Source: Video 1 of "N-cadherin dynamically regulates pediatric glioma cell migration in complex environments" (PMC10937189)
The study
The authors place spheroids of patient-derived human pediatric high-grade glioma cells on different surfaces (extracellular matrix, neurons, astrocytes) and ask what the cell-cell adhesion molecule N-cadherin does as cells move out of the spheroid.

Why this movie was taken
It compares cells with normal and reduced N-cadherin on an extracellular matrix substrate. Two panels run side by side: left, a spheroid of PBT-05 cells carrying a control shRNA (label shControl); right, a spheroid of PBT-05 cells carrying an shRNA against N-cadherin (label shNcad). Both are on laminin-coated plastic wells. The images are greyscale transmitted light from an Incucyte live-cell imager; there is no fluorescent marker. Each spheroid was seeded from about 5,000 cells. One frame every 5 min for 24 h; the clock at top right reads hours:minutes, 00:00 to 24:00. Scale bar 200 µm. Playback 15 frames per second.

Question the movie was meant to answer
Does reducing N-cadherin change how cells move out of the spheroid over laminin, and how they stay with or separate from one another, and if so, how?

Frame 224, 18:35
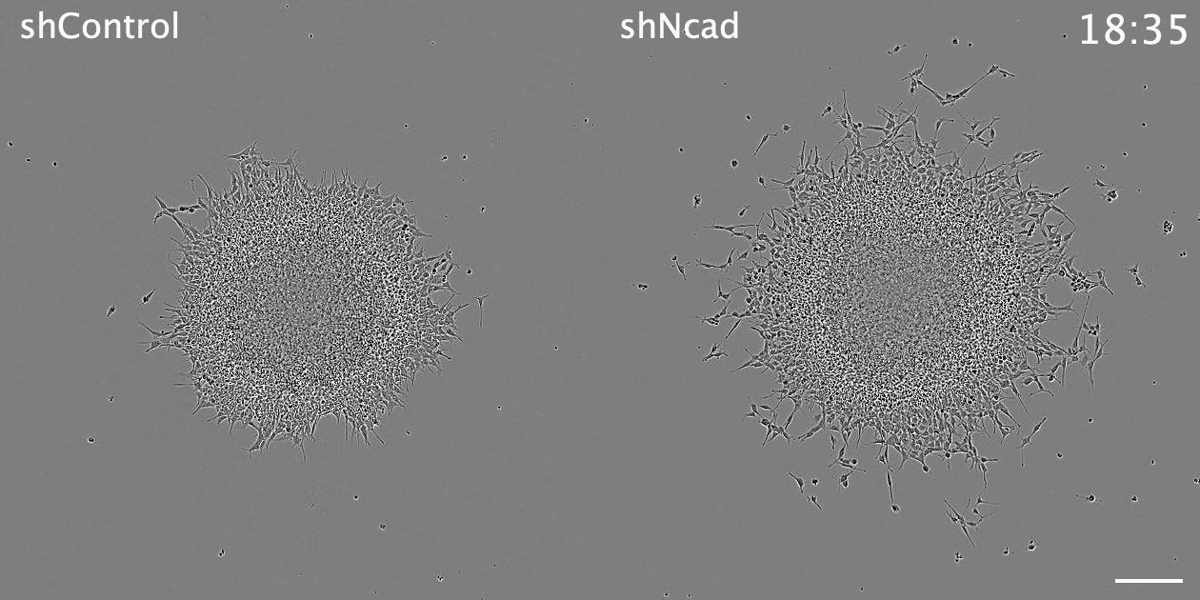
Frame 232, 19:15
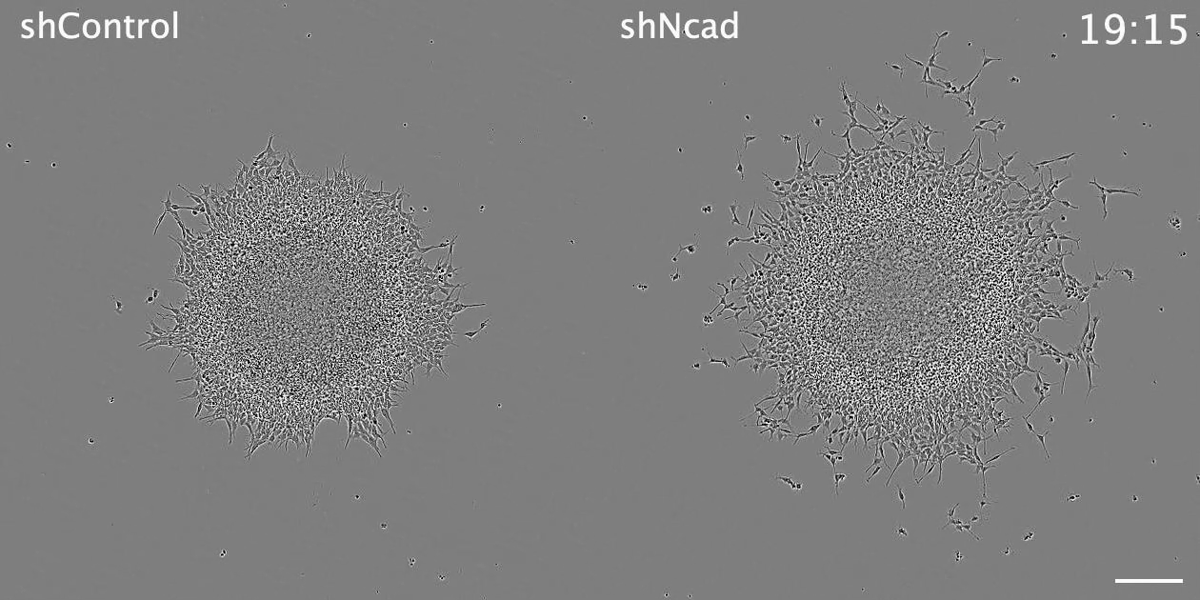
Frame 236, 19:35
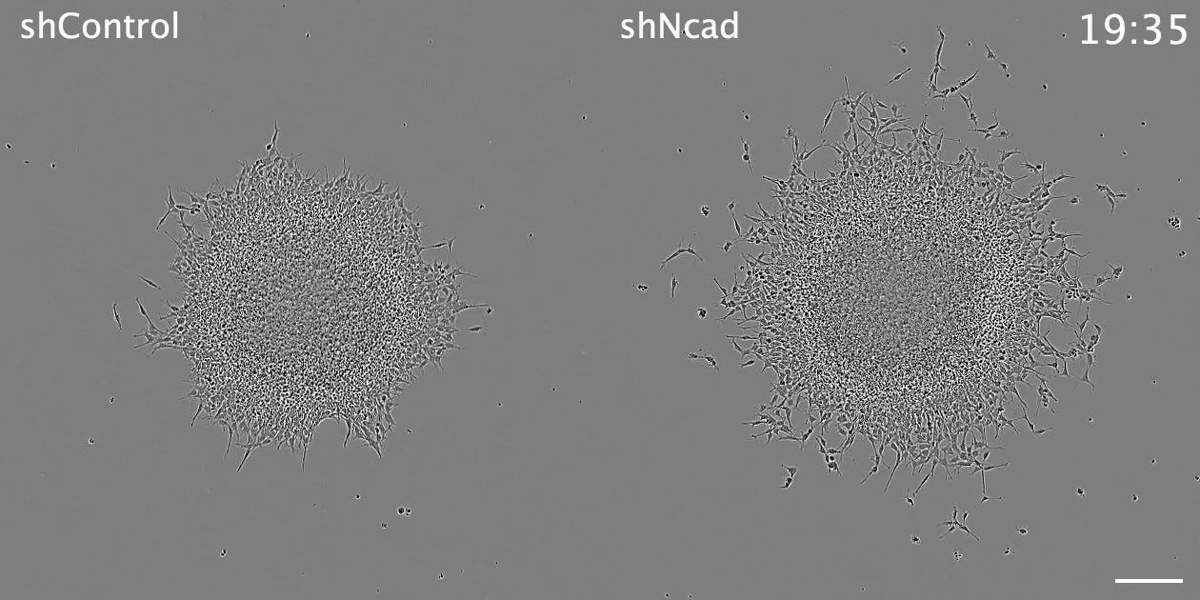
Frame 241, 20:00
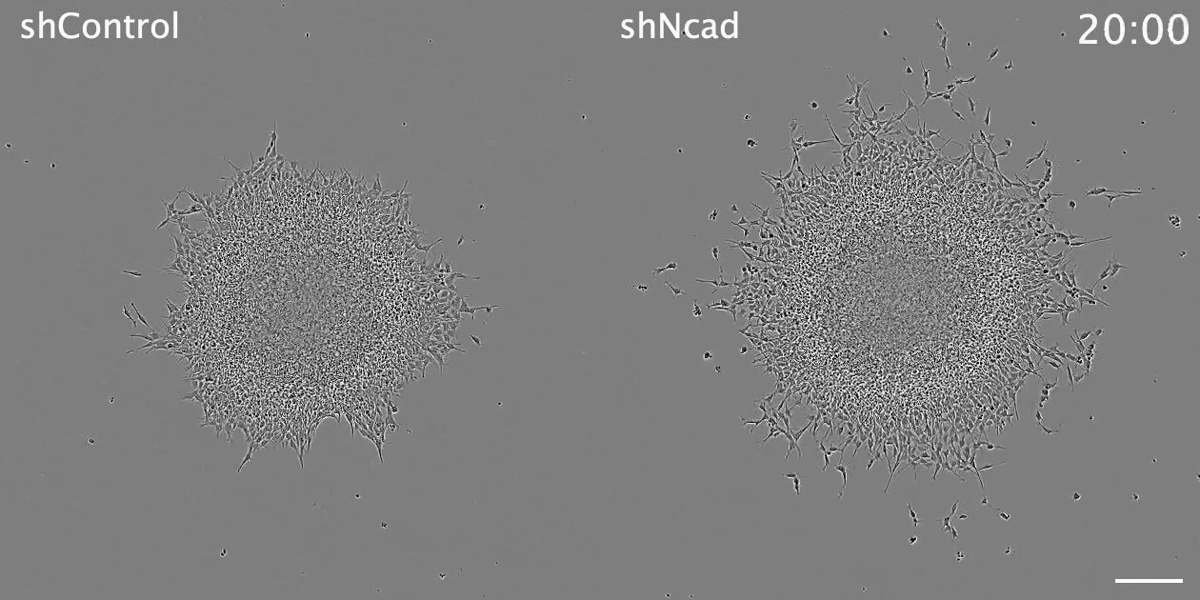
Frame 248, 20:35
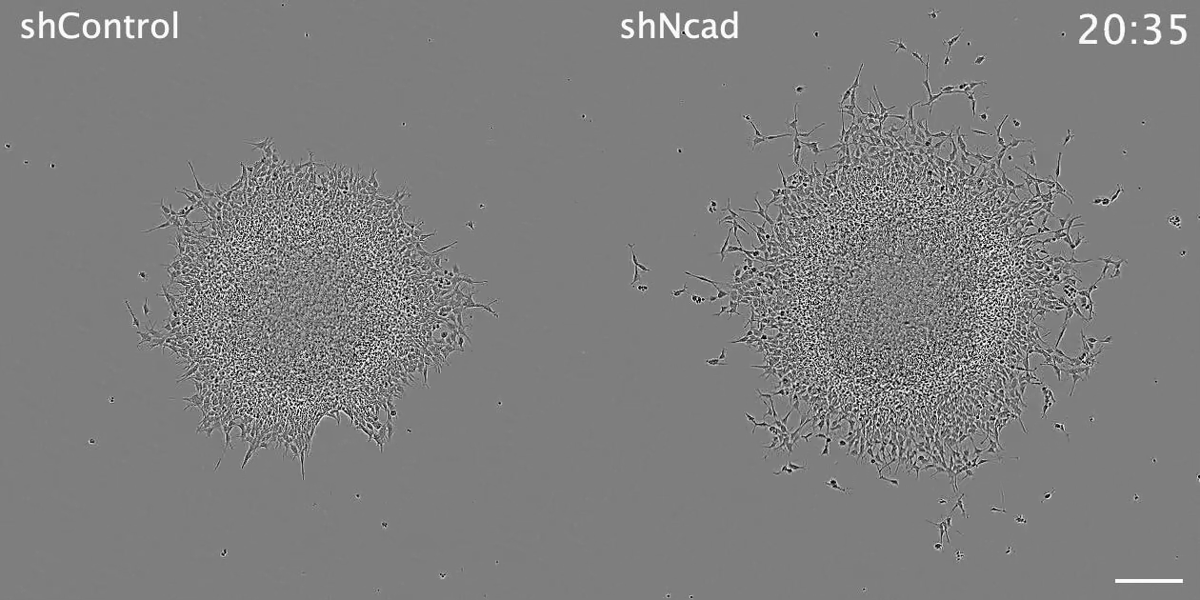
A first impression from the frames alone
A smooth concave bay persists while its flanking prongs advance. Seen: from about 16:25-17:05 the control border forms a smooth, line-like arc with few protrusions. It is still there at 24:00. By my rough reading its floor moves only 10-20 µm in seven hours, while the prongs on either side project well beyond it. Most of the remaining rim is spiky. Known: in epithelial fronts and wounds, concave edges can carry supracellular actin cables coupled through cadherins. Inference: N-cadherin-coupled glioma cells might pull a shared contractile edge between anchored prongs. That would make cadherin shape the front as well as restrain single cells. I see no comparably smooth, lasting arc in the knockdown. A patch of poor laminin would look the same.

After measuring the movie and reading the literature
Spreading tumor cells stall around one fixed spot
One smooth notch in the edge of one spreading control tumor ball is real and stays fixed to the same spot on the dish for about ten hours without closing; a flaw in the surface, which was not imaged, is a likelier reason than cells pulling together on a shared cable.

What the cause needs is untested: laminin, actin and myosin were not imaged, nothing was cut, and there is one spheroid per condition. What follows is one bay in one control spheroid.

The control spheroid spreads as a cohesive sheet whose rim bristles with processes. At its lower border one stretch stops and becomes a smooth concave bay, as the first reader saw. Both panels rotate by about 6.5° relative to stationary specks, so I measured in dish coordinates.

The bay is real. Its floor moved about 18 µm between 15:40 and 24:00, and about 27 µm since 10:40, while the flanking prongs extended about 110 and 145 µm. A typical point of the final control rim coincided with the edge in 16% of late frames; the bay reached 91%. It was the only arc above 70% in the control, and the knockdown had none. Other control angles also advanced slowly, and short processes entered the bay, so it is unusual for persistence, not for slowness.

The proposed meaning is a contractile edge shared through N-cadherin. The movie does not support it. Contours hours apart superimpose, and the bay kept a width of 84-119 µm near its floor without steady closing. Cells lining an unsuitable spot would do this; an arc stretched between advancing prongs should shift (inference). Before cells arrived, faint dish-fixed specks and haze lay inside the bay and below its mouth, near the 99th percentile of clear background at the centre.

That link is weak. Placing the bay shape at other angles of equal radius gave as much haze in 7 of 165 placements, about one in twenty. All 12 other hazy blobs in the two panels were later overrun, so haze alone does not stop cells. I put a surface flaw at about 60%, a chance lag between two streams at about 25%, and an N-cadherin cable as cause at about 12%.

A tense edge may still line a flaw. Keratinocyte sheets make actin cables round non-adhesive discs and close those 100 µm wide; MDCK colonies build cables at concave edges. In the source paper, knockdown cells also show concave arcs between strands, so the shape alone is not evidence for N-cadherin. The knockdown spheroid never met this spot, so the lack of a bay there is uninformative.

The passages I read do not mention the bay, but what looks like this spheroid is printed in Fig 1A. The observation stands; the interpretation is not supported.

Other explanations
(a) N-cadherin-coupled contractile cable as cause: about 12%. For: smooth bright-edged concave arc, present only in the control panel. Against: pinned to the dish, no net closure, no actin or myosin signal, 1 of 1 versus 0 of 1 spheroids. Concave arcs between strands also appear in published knockdown images (Fig 2B; shNcad #1 inset of Fig S1N), so an arc shape does not require normal N-cadherin. Those arcs are smaller or of unknown lifetime, so this is only partial counter-evidence.
(b) Chance: a slow sector between two streams led by prong cells, with no flaw: about 25%. For: other slow control angles exist and the Fig S1N control inset has another prong beside an empty notch. Against: none in the movie has comparable dwell.
(c) Image artefact (registration, segmentation, focus): under 3%; the bay is visible in raw frames and survives registration.
(d) Flaw plus ordinary edge tension smoothing the floor: included in the 60%; cannot be separated here.
(e) Knockdown cells cross such a patch more readily: untested; the knockdown spheroid never met this patch.

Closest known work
Nearest opened: PMC4309897 (passages). Keratinocyte sheets round circular non-adhesive gaps form supracellular actin cables; 100 µm gaps close, 150 µm in about 20%, 200 µm barely invaded; MDCK cells close them poorly. Same: cells stopping at an unfillable area of similar size with a smooth concave edge. Differs: designed patch, epithelium, enclosed gap, stained actin. It also describes Kim et al., monolayers that surround but never invade non-adherent islands; that paper was not found or opened.
PMC10482382 (opened in passages): MDCK colonies have actin cables at concave and focal adhesions at convex edges; epithelial and stained.
PMC10937189 (source, opened in passages): N-cadherin and cohesion; no bay in the text found.
Not opened, abstracts only: PMC12527913 (purse-string-like movement at concave edges), PMC12822358 (actomyosin cables in mesenchymal neural crest clusters).
Left as new: only that one glioma spheroid front shows the same geometry for about 10 h; no mechanism.

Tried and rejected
Raw panel coordinates: rejected, because panels rotate about 6.5° relative to stationary specks. Radial first-exit profiles as a pinning test in the knockdown: rejected, because gaps between dispersed cells give false short radii; edge dwell was used. High-gain viewing whitened the background. A first floor/prong script crashed and was rewritten. Haze as a general predictor of exclusion: failed, 12 of 12 other blobs were overrun. The equal-radius rotation test weakened the haze evidence to about 1 in 20, and the flaw explanation was lowered from 70% to 60%.

